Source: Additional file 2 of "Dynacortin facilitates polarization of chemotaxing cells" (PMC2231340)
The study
The authors examine what dynacortin, a protein that cross-links actin filaments, does in Dictyostelium discoideum cells during chemotaxis. They use live imaging, cells depleted of dynacortin, and assays with purified actin.

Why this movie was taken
It is part of the basic description of where dynacortin is in moving cells. Wild-type cells expressing GFP-dynacortin were starved until aggregation-competent and exposed to the chemoattractant cAMP released from a micropipette. Imaging is by total internal reflection fluorescence (TIRF; 488 nm laser, 60x NA 1.45 objective, 1.6x optivar), which mainly shows GFP in the cortical layer close to the coverslip and greatly reduces signal from the cytosol. Single grey-scale panel; brighter means more GFP-dynacortin signal near that surface. Several cells of differing brightness are in the field. The caption gives frames every 1 s; some frames in the file are repeats. No clock, scale bar or pipette mark is visible in the first and last frames, so the pipette position is not known from them.

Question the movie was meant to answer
How is GFP-dynacortin distributed at the cell surface as cells move during chemotaxis, and does this distribution change over time?

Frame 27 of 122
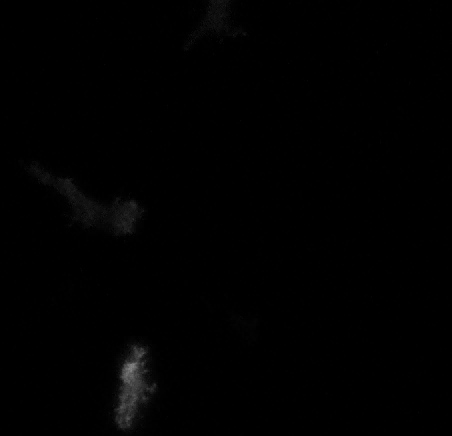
These are starved, aggregation-competent Dictyostelium amoebae, which sense cAMP through surface receptors and crawl toward its source. In such cells, G-protein and Ras/PI3K signalling is known to favour branched actin growth at the front, while myosin II contracts the rear and flanks. The actin cortex beneath the membrane has to stay stiff enough to hold the cell's shape yet be remodelled within seconds as protrusions form and retract. Dynacortin cross-links actin filaments and so should help set those mechanics; the movie asks where it sits in the substrate-facing cortex and whether it redistributes as cells move.

The cells are already spread on the glass and mostly elongated, as expected of polarised amoebae. In the brightest cell, GFP-dynacortin covers most of the contact area but unevenly, with a dense patch toward one end and small, weaker projections along one flank. That patch could be locally concentrated cross-linker or membrane pressed closer to the glass, since TIRF signal rises with both. A dimmer neighbour has a broad, slightly brighter end and a long, narrow extension; one frame cannot say which end leads. Differences between cells probably reflect expression level as well as adhesion, so comparisons within a cell are safer.

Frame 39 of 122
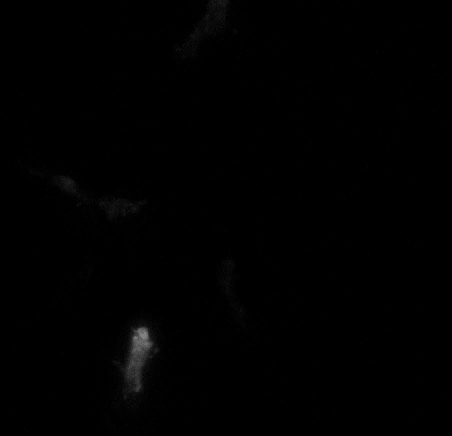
The brightest cell is now clearly polarised: the end that held the dense patch leads and the opposite end draws in. GFP-dynacortin first spreads diffusely there, then gathers into a compact zone at the advancing tip, which weakens and reforms as the cell moves. This suggests that cross-linker joins newly built actin at the front within seconds, though closer apposition to the glass could add to the signal. The rear retracts further than the front advances, so the contact area shortens and narrows, probably through myosin II contraction and detachment.

Meanwhile this cell puts out a side pseudopod with less dynacortin signal than the tip. It thins and largely disappears, leaving a faint remnant, as if the dominant front had outcompeted it; lifting off the glass is also possible.

The dimmer neighbour's footprint shrinks into two patches joined by a faint stretch, probably where its body has lifted away. A very faint cell gains a long, narrow contact.

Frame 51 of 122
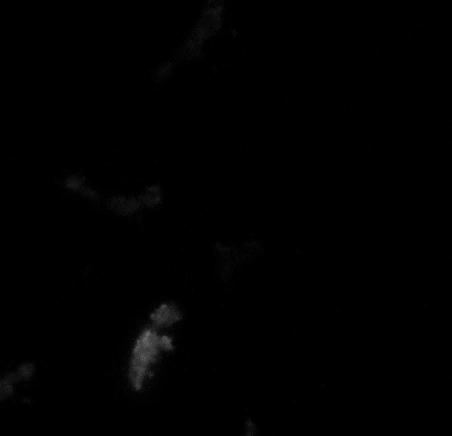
The brightest cell switches from a compact, dynacortin-rich tip to building several protrusions at its front. The tip's GFP-dynacortin concentration fades as a side pseudopod spreads from the front flank and becomes ragged. A small separate contact then appears ahead and quickly expands, with a dim gap behind it. Most likely a pseudopod reached forward above the glass and touched down, the gap being membrane beyond TIRF's reach. The new contact carries dynacortin but is no brighter than the cell body, so strong enrichment is transient rather than a fixed feature of every advancing front. The rear barely moves: extension now outpaces retraction, the reverse of the previous interval.

The dimmer neighbour briefly restores a continuous contact, then its narrow end draws in while the opposite end gains a fresh patch, identifying that end as the front. The faintest cell loses its tail contact and its front forks into two pseudopods. The cell at the field's upper edge also establishes a separate contact beyond its body.

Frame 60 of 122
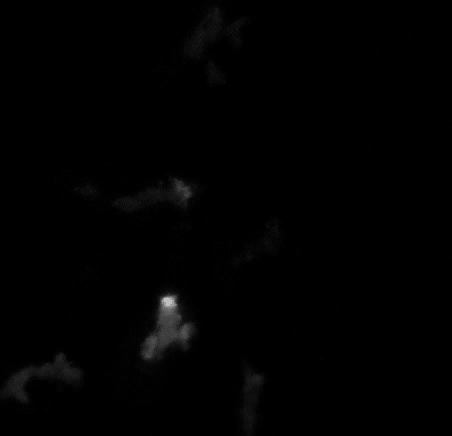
The brightest cell re-establishes a single dominant, dynacortin-rich front. The gap behind its forward contact fills in, supporting the idea that a pseudopod touched down ahead of the body. GFP-dynacortin then concentrates at the tip in stages, ending far above the cell body. The tip gains little ground meanwhile; the rear does most of the moving, probably by myosin II contraction and detachment. Enrichment therefore need not mean fast advance: cross-linker may be loading onto an actin network that is still assembling or being compacted, though closer apposition to the glass remains possible. The flank pseudopod persists as a dimmer lobe.

The dimmer neighbour builds a similar dynacortin-rich front, but there the end clearly advances while the tail contact fades. The faintest cell's fork resolves to one branch, as if the pseudopods competed. At the upper edge, two contacts grow beside the cell body as its narrow end withdraws. Cells at the left and lower edges extend farther into view, without comparable enrichment.

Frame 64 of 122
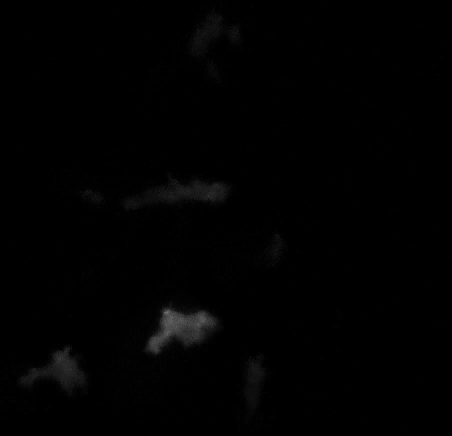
The brightest cell reorients by switching fronts. Its dense GFP-dynacortin cap disperses almost at once, and the old tip then shrinks to a small bright remnant and draws back. Meanwhile the flank pseudopod gains dynacortin-rich foci, broadens and extends sideways as the new leading lobe, where the enrichment fades in turn. Probably actin assembly shifts to the flank while the old network disassembles, releasing its cross-linker; the cap lifting off the glass could add to the loss. The single front I called dominant was therefore short-lived.

The dimmer neighbour uses its enriched front differently: a dim protrusion extends beyond the dense patch, then fills out as the signal evens along it. An enriched front can thus precede either retraction or advance, so dynacortin seems to mark transient network states rather than commit a cell to a direction.

The left-hand cell draws in its tail and broadens its front, with a brief bright patch there. The faintest cell loses its rear contact.

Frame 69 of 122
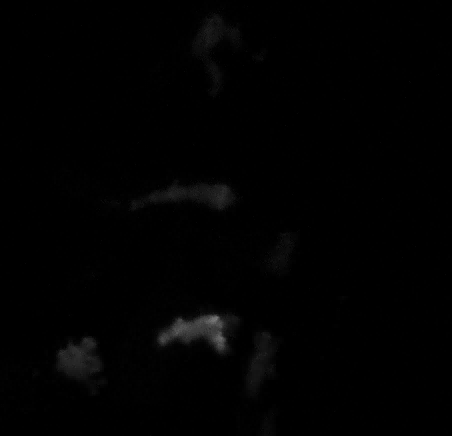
The brightest cell commits to its new direction by rebuilding a dynacortin-rich front in the former flank lobe, confirming the switch. The lobe first extends with an even signal. GFP-dynacortin then jumps to a dense patch there within about a second, and the patch redistributes into two diverging branches as the leading edge spreads. A dim protrusion reaches beyond one branch, much as in the dimmer neighbour. Probably fresh membrane and actin advance first, and cross-linker loads onto the network behind, although closer contact with the glass could contribute.

The rear also gains a bright focus while the front is loading, then dims as it draws in. Enrichment is therefore not exclusive to protrusions; a contracting cortex may be compacted there, probably by myosin II, and the body narrows as the old tip is absorbed.

The left-hand cell loses its tail contact and becomes compact, with several small lobes. The dimmer neighbour broadens its front as its trailing contact fades.

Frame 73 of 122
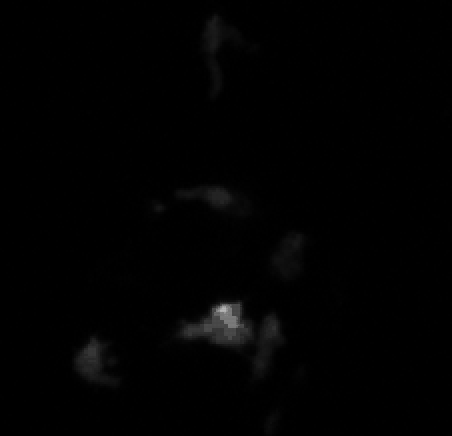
The brightest cell turns its forked front into one broad leading lobe. The dim protrusion noted earlier gains signal and the space between the branches fills, while a short, dynacortin-rich projection appears on the front flank and is then absorbed as membrane spreads around it. The densest GFP-dynacortin ends up just behind a dimmer margin, supporting the idea that new protrusion leads and cross-linker builds up in the network behind, although coarse compression in the latest frame blurs the finer pattern. The rear draws in and narrows to a stalk, so advance and retraction now run together.

The dimmer neighbour again sends a faint protrusion beyond its denser front. Within about a second, much of its rear contact disappears, leaving a separate spot, probably the tail tip still adhering while the membrane between has lifted.

The left-hand cell retracts its rear edge and extends two arms around a dim gap, perhaps competing pseudopods. These three cells advance in roughly the same direction, as expected if they share a cAMP gradient.

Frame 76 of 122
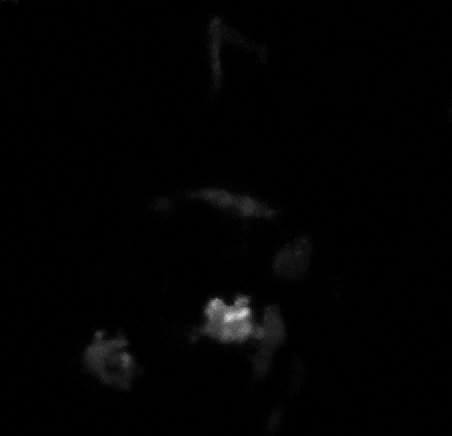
The brightest cell pulls in its rear while its front splits again. The stalk shortens to a faint remnant, probably through myosin II contraction and detachment, and the body becomes compact. GFP-dynacortin first spreads from the front flank to the leading corner. That corner then dims as a dense bar forms across the base of one of two blunt lobes separated by a notch. The lobes are dimmer than the bar, again placing the densest cross-linker behind the margin; a membrane fold pressed to the glass could look similar. The broad single lobe I described was thus brief, or partly a product of compression.

The left-hand cell's two arms join around the dim gap, after a dynacortin-rich focus appears there and then sits on the inner rim. I called these competing pseudopods, but they merge instead. The gap is probably membrane still off the glass, though a macropinocytic cup is possible.

The dimmer neighbour's dense patch shifts forward, then a dim tip extends beyond it, while its tail contact persists.

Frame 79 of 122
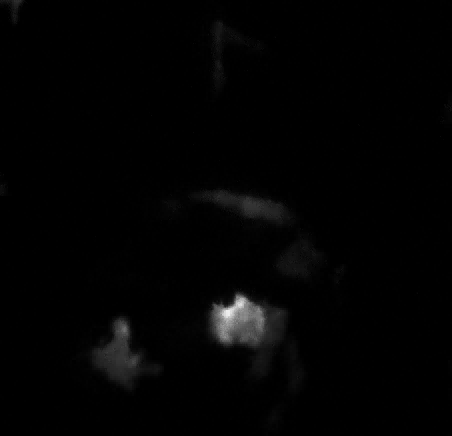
The brightest cell turns its split front into a broader contact, releasing its dense GFP-dynacortin almost as fast as it gathers. The bar at the lobe's base first becomes a compact patch filling much of that lobe while the last tail contact vanishes. The patch then disperses as the cell spreads toward and abuts, or overlaps, the dim cell beside it, and new foci line the notch and a pointed projection. These foci lie at or near the margin, so dense cross-linker is not always set back from the edge as I had suggested. Rapid actin turnover would explain the shift, though membrane pressed onto the glass could contribute.

The left-hand cell's dim gap fills, favouring membrane settling onto the glass, although cup closure remains possible. One small lobe disappears as its neighbour lengthens into a narrow pseudopod with a modestly enriched tip; a dim side protrusion also appears.

The dimmer neighbour's forward tip broadens and fills with a more even signal while its tail contact fades, repeating its extend-then-fill advance.

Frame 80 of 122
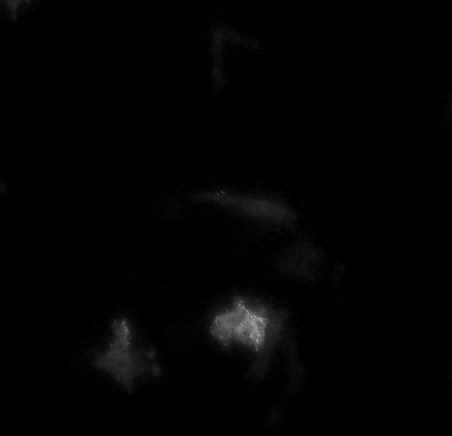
The brightest cell appears to shift its dense GFP-dynacortin across the contact within a single frame step, from the notch to the side abutting the dim cell. The foci at the notch are gone and the small horn beside it has drawn in, while a speckled band now runs from the pointed projection down the opposite side into a short spike. The cell itself barely travels, so cross-linker exchange between actin structures is possible. However, the brightest cell, the left-hand cell and the dimmer neighbour soften and dim in the same step, their margins losing about a fifth to a quarter of their sharpness. A change of focus or illumination depth could therefore have exchanged one pattern for another, and the shift is not yet secure. Contact with the neighbour might favour that side, but one frame cannot show it, and the speckles need not be actin foci.

The left-hand cell keeps its narrow pseudopod, with signal now strongest along one flank. Its side protrusion breaks into separate spots, probably small contacts remaining as the membrane between them lifts.

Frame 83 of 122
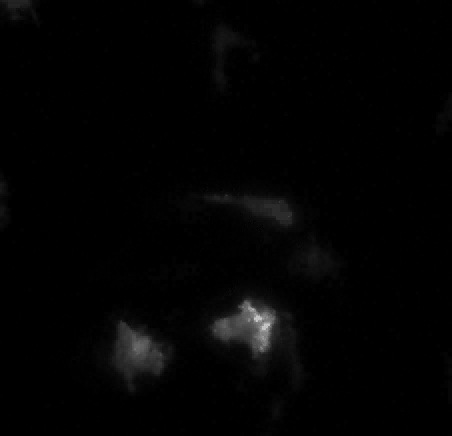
The brightest cell settles on the side abutting the dim cell as its new front. GFP-dynacortin is still concentrated there, now in coarse dense patches from the pointed projection down the outer flank. That edge has moved outward, while the opposite side has narrowed into a dimmer, blunt rear, probably through contraction and detachment. A weaker lobe lies beyond the upper part of the band, so some new membrane again precedes dense cross-linker. The band's persistence makes the earlier side shift more credible, although its fine speckle remains uncertain. In between, all cells blur together, almost certainly from lost focus, so the band's brief disappearance is not cross-linker release.

The left-hand cell shifts toward its side protrusion: the spots join a broad contact, a denser patch forms nearby, and both the narrow pseudopod and the opposite flank draw in. I read those spots as remnants of lifting membrane; they now look more like early contacts of an advancing lobe.

The dimmer neighbour keeps its thin tail and a broad, fairly even front.

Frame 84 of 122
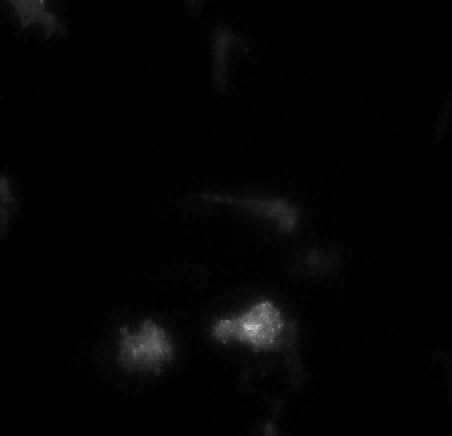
The brightest cell fills out its front into one rounded lobe while GFP-dynacortin leaves the outer flank. The region between the pointed projection and the flank is now continuous contact, and the lower projection has drawn in. The densest signal is a short bar at the lobe's base, near a pinched neck leading to a small rear lobe. Probably the flank network disassembled as new cortex spread, with cross-linker retained or reloaded behind it; a membrane fold pressed to the glass could also form the bar. The band I called persistent was therefore short-lived.

The left-hand cell looks rounder: its narrow pseudopod shrinks to a stub, its lower spike disappears, and its dense patch gives way to a diffuse contact reaching farther on the former side-protrusion side. The dimmer neighbour's front edges forward while its tail persists. The upper-left cell gains a large contact. The cells are still blurred and hazy, so the softened outlines and the diffuse contact are partly optical. The brightest cell's and neighbour's fronts move only slightly and the upper-edge cell stays in place, so these contact changes do not reflect a long gap in time.

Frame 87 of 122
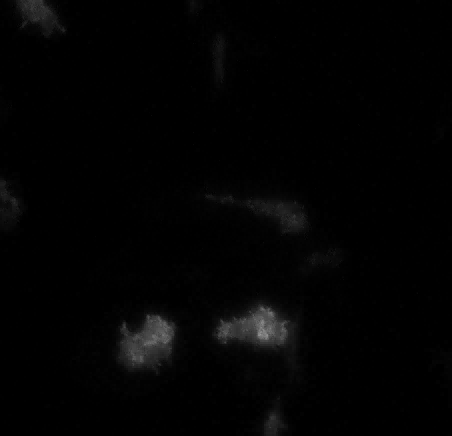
The left-hand cell repolarises by pushing out a new front. A blunt lobe first rises beside the small stub. It then broadens while GFP-dynacortin becomes denser through it, from about half the body's signal to above it, so protrusion again precedes loading. The stub persists across a notch. Focus sharpens over this interval, which may exaggerate the loading, but the lobe brightens relative to the body of the same cell.

The brightest cell elongates along its axis. Its bar breaks up, and the densest dynacortin re-forms farther forward as a patch running across the cell, behind a dimmer lobe reaching toward the dim neighbour. The pinched neck fills with even signal, probably as membrane settles onto the glass, so the neck did not mark an imminent rear release. The rear lobe stays attached.

The dimmer neighbour edges forward while its tail tip shortens, leaving spotty contacts; the faintest cell's contact ahead of it shrinks. The upper-edge cell loses its side arm and keeps one narrow, bar-shaped contact. The cells at the left and lower edges extend farther into view. Fine spikes on the upper-left cell could be filopodia or retraction fibres, perhaps revealed by sharper focus.

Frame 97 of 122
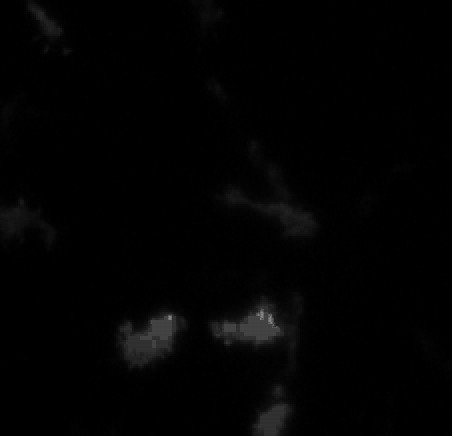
The brightest cell disperses its dense GFP-dynacortin and rebuilds it at the margin with little net travel. The patch first splits into foci, including one well behind the front, then evens out. The front tapers and blunts again as a dense band forms near it and thin, dynacortin-rich spikes project from the flank. These could be filopodia or retraction fibres. Because the cell stays in place, cross-linker probably exchanges as actin turns over, though contact changes could contribute.

The left-hand cell shows a similar sequence: foci at its lobe's base fade, and signal then lines the lobe's margin. A dim protrusion finally appears beyond a bright corner, but coarse compression obscures its detail.

The dimmer neighbour's tail separates, then broadens and reconnects, so its earlier fading was not committed detachment. The faintest cell's contact ahead of it breaks into specks and is lost. Meanwhile the upper-edge cell's bar shrinks to its leading end, and faint new contacts appear in line beyond it until they reach the neighbour's body. Most likely the upper-edge cell is stretching toward the neighbour's front, touching the glass in patches, though a second cell could have made the nearer spots. The left- and lower-edge cells enter farther, the former with two arms.

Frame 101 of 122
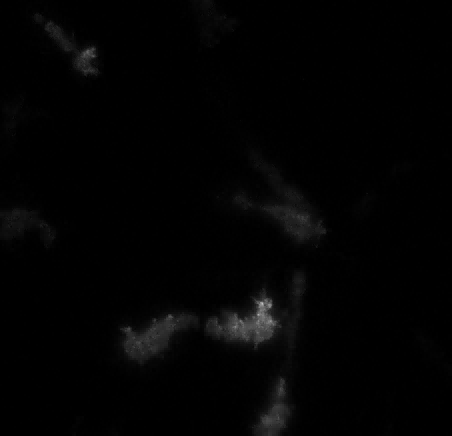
The brightest cell pushes a narrow pseudopod from its front flank, and GFP-dynacortin loads it almost as it forms. The projection first shows a dense rim around a dimmer centre, then fills, and finally becomes a knobby tip with fine spikes. The rim could be a cup or membrane not yet settled on the glass; cross-linker loading onto new actin and closer contact could both explain the filling. The rear does not retract; it broadens and gains foci.

The upper-left cell sets down a small separate contact ahead of its body, which within a few frames becomes a dynacortin-rich, forked front, brighter than the body. The left-hand cell instead extends a dim, even pseudopod almost to the brightest cell's rear, leaving foci at its base: fast extension need not carry enrichment.

Cells now converge from several sides on the neighbour's front. The upper-edge cell's last rear contact disappears as its forward spots fuse into a streak alongside the neighbour; the dim cell beside the brightest one sends a long, thin contact the same way, and faint cells from the opposite side point back toward it. A cAMP source probably lies just beyond that front, either the pipette or an aggregation centre. The lower-edge cell joins its forward spot into a narrow, enriched projection.

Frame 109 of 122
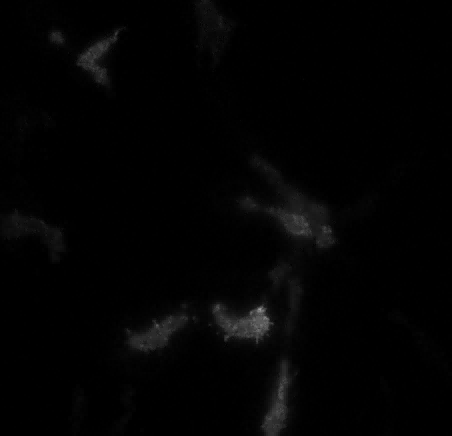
The brightest cell's dense flank pseudopod shortens on the glass while a dim extension reaches on beyond it. The knobby tip shrinks to a stub as a faint streak rises from it, brightens into a separate contact, and for a moment tapers back to the stub. Probably the same pseudopod reached forward above the glass with little signal and touched down, so the loss of its dense footprint need not be a true retraction; the adjacent dim cell could still have made the contact. The rear foci even out, and the rear narrows and curls, briefly gaining a dense tip, perhaps compacted cortex.

The upper-left cell advances: enrichment disperses from its fork as both branches lengthen and its tail breaks down to one spot. This resembles cross-linker release or redistribution as the network spreads.

At the convergence point, dim spots ahead of the dimmer neighbour fill into a lobe within seconds while a denser patch forms behind. This looks like another extend-then-load sequence, although the upper-edge cell now lies alongside and could own the lobe. The dim cell's thin contact reaches up to the same place. The left-hand cell's even pseudopod withdraws or lifts, leaving spotty contacts. The lower-edge cell lengthens its narrow projection as the enrichment evens out.

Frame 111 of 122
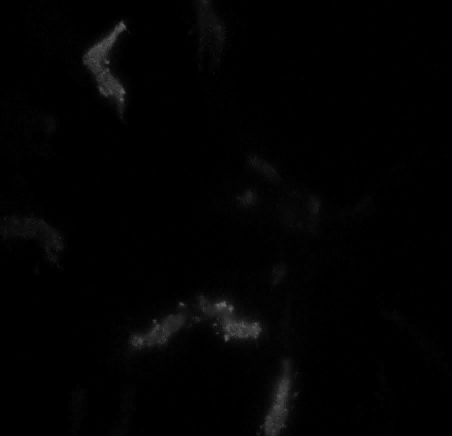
Where the cells have converged, contact with the glass is lost abruptly. The dimmer neighbour loses its front lobe first and then most of its body contact. The upper-edge cell alongside fades to a streak, and the dim cell's thin contact below them almost vanishes in the same steps. The neighbour's tail spot persists. Because the upper-left cell stays bright, this is probably local lifting, perhaps as crowded cells press together or climb over one another near the source; it need not be dynacortin release.

The brightest cell appears active at both ends. Its flank stub thins to a spike and disappears and the old front draws in, but the dim contact that touched down beyond the stub remains, so part of this front may still be held above the glass. GFP-dynacortin gathers at the curled rear tip as a dimmer lobe spreads beyond it toward the left-hand cell. I suggested compacted cortex at that tip; a new protrusion loading cross-linker is also possible, though the dim lobe could belong to the left-hand cell, whose spotty contacts lie beside it.

The upper-left cell frees its tail spot and advances its lower branch: a separate contact appears ahead, then joins the body, another touch-down-and-fill step.

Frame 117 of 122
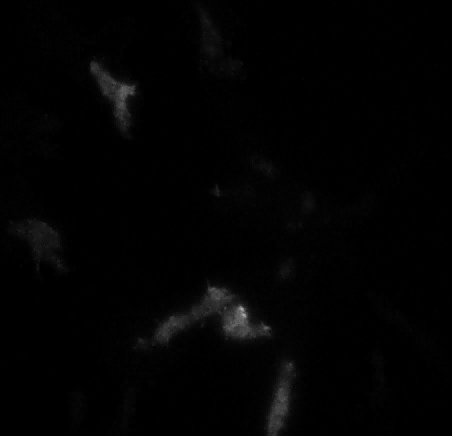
The left-hand cell reaches the brightest cell with one continuous front. Its spotty contacts and the dim lobe beyond them join into a strip ending in a rounded tip with a modest GFP-dynacortin rim, while its rear narrows and leaves a faint remnant. The lobe I linked to the brightest cell's rear therefore most likely belonged to this cell, whose front now meets that rear.

The brightest cell first loses its dense tip foci. A much denser focus then appears abruptly beside the left-hand cell's front and broadens as that flank bulges, while its far end thins to a point. Cross-linker probably loads a new protrusion there; contact might promote this, or press membrane onto the glass.

The upper-left cell repeats the switch: its upper arm thins to a beaded strand and disappears as a side lobe gains a dense focus, lengthens and evens out. Beading in the retracting arm again shows that enrichment is not exclusive to fronts.

The dimmer neighbour's contact fades further: its tail spot dims as a small, bright spike appears behind it, on the side away from the convergence point, possibly a retraction fibre or another cell touching down. The left-edge cell draws in its rear and broadens.

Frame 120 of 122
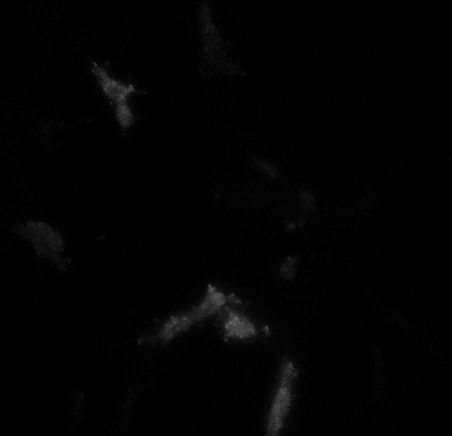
The brightest cell releases its dense flank GFP-dynacortin within a few frames and pulls into a compact contact. The focus disperses, the bulge flattens, and signal evens across the body, while the pointed end shrinks to an isolated spot, probably still adhering as membrane lifts between. I suggested that focus was loading a new protrusion; no sustained advance follows, so it was at most a brief attempt, or membrane briefly pressed onto the glass.

Beside it, the left-hand cell's front contact breaks up: its tip narrows upward, and a small patch stands apart across a dim gap. That patch probably belongs to this cell, either a remnant or a new touchdown, although the brightest cell could have made it. The rear thins to a faint strand.

The upper-left cell's side lobe tapers to a thin, weak projection, perhaps a filopodium or retraction fibre, while its lower branch draws in slightly and rounds behind a neck. Neither recently enriched site has become a lasting front.

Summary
Starved *Dictyostelium* amoebae move by coordinating actin-driven protrusion with rear contraction, known from other work to depend on myosin II. Dynacortin, an actin cross-linker, helps set the cortex's viscoelasticity (PMC3343096). Frames are nominally 1 s apart, but about one in three repeats the one before, so rates are approximate.

From frames 27 to 39 the brightest cell polarised, gathering GFP-dynacortin at its leading tip. A denser cap formed by frame 60 and dispersed by 64 as the cell switched to a flank pseudopod, which loaded by 69. From 73 to 87 that cell repeatedly split, broadened and rearranged its dense zones. An enriched pseudopod formed by 101; its dense footprint then shrank as a dim contact touched down beyond it (109). By 120 the cell was compact and more even, its rear beside the left-hand cell's front.

From about 97, cells converged from several sides on one region just beyond the dimmer neighbour's front: the upper-edge cell stretched to it, a dim cell reached up to it, and faint cells pointed at it from the opposite side. At 110–111 several of these contacts faded together.

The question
The movie answers this partly. GFP-dynacortin spans much of the substrate-facing cortex, with local enrichment often at or just behind protruding fronts (frames 60, 69, 101). This pattern is dynamic: patches form, move and disperse within a few frames (60–64, 76–79, 117–120). Enrichment is neither necessary for extension (the left-hand cell's even pseudopod, 101) nor sufficient for continued advance (60–64), and it also occurs at rears or retracting arms (69, 117). The convergence suggests where the cAMP source lies, and the brightest cell's net travel points within about 15° of it, although its dense patches shift among fronts, flanks and rear. No pipette is visible, so the source is inferred. TIRF alone cannot separate more cross-linker from closer membrane, and without a membrane reference or actin marker true enrichment and actin binding are not shown. Frames 73 and 97 are coarsely compressed, and cells are out of focus from about 80 to 86.

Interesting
1. Dim protrusions often precede dense dynacortin (64, 69, 87). New cortex may form first and be cross-linked later, or membrane may simply settle onto the glass. The sequence is moderately certain, the cause uncertain. Two-colour TIRF with a membrane or inert cytosolic marker, plus an actin marker, would separate these.

2. Separate contacts appear ahead of the body and then join it (51–60, 101, 111). Cells may reach above the glass, touch down and fill in. I am fairly confident of the contact pattern, less so of the arch. Simultaneous interference reflection and confocal z-stacks would test it, and dynacortin-depleted cells would show whether cross-linking matters.

3. Cells that converge on one region then lose contact with the glass together (97–111). They may pile up or climb over one another at the cAMP source, whether pipette or aggregation centre. The convergence is fairly certain, the reason for lifting is not. Marking the pipette and taking z-stacks would test it.

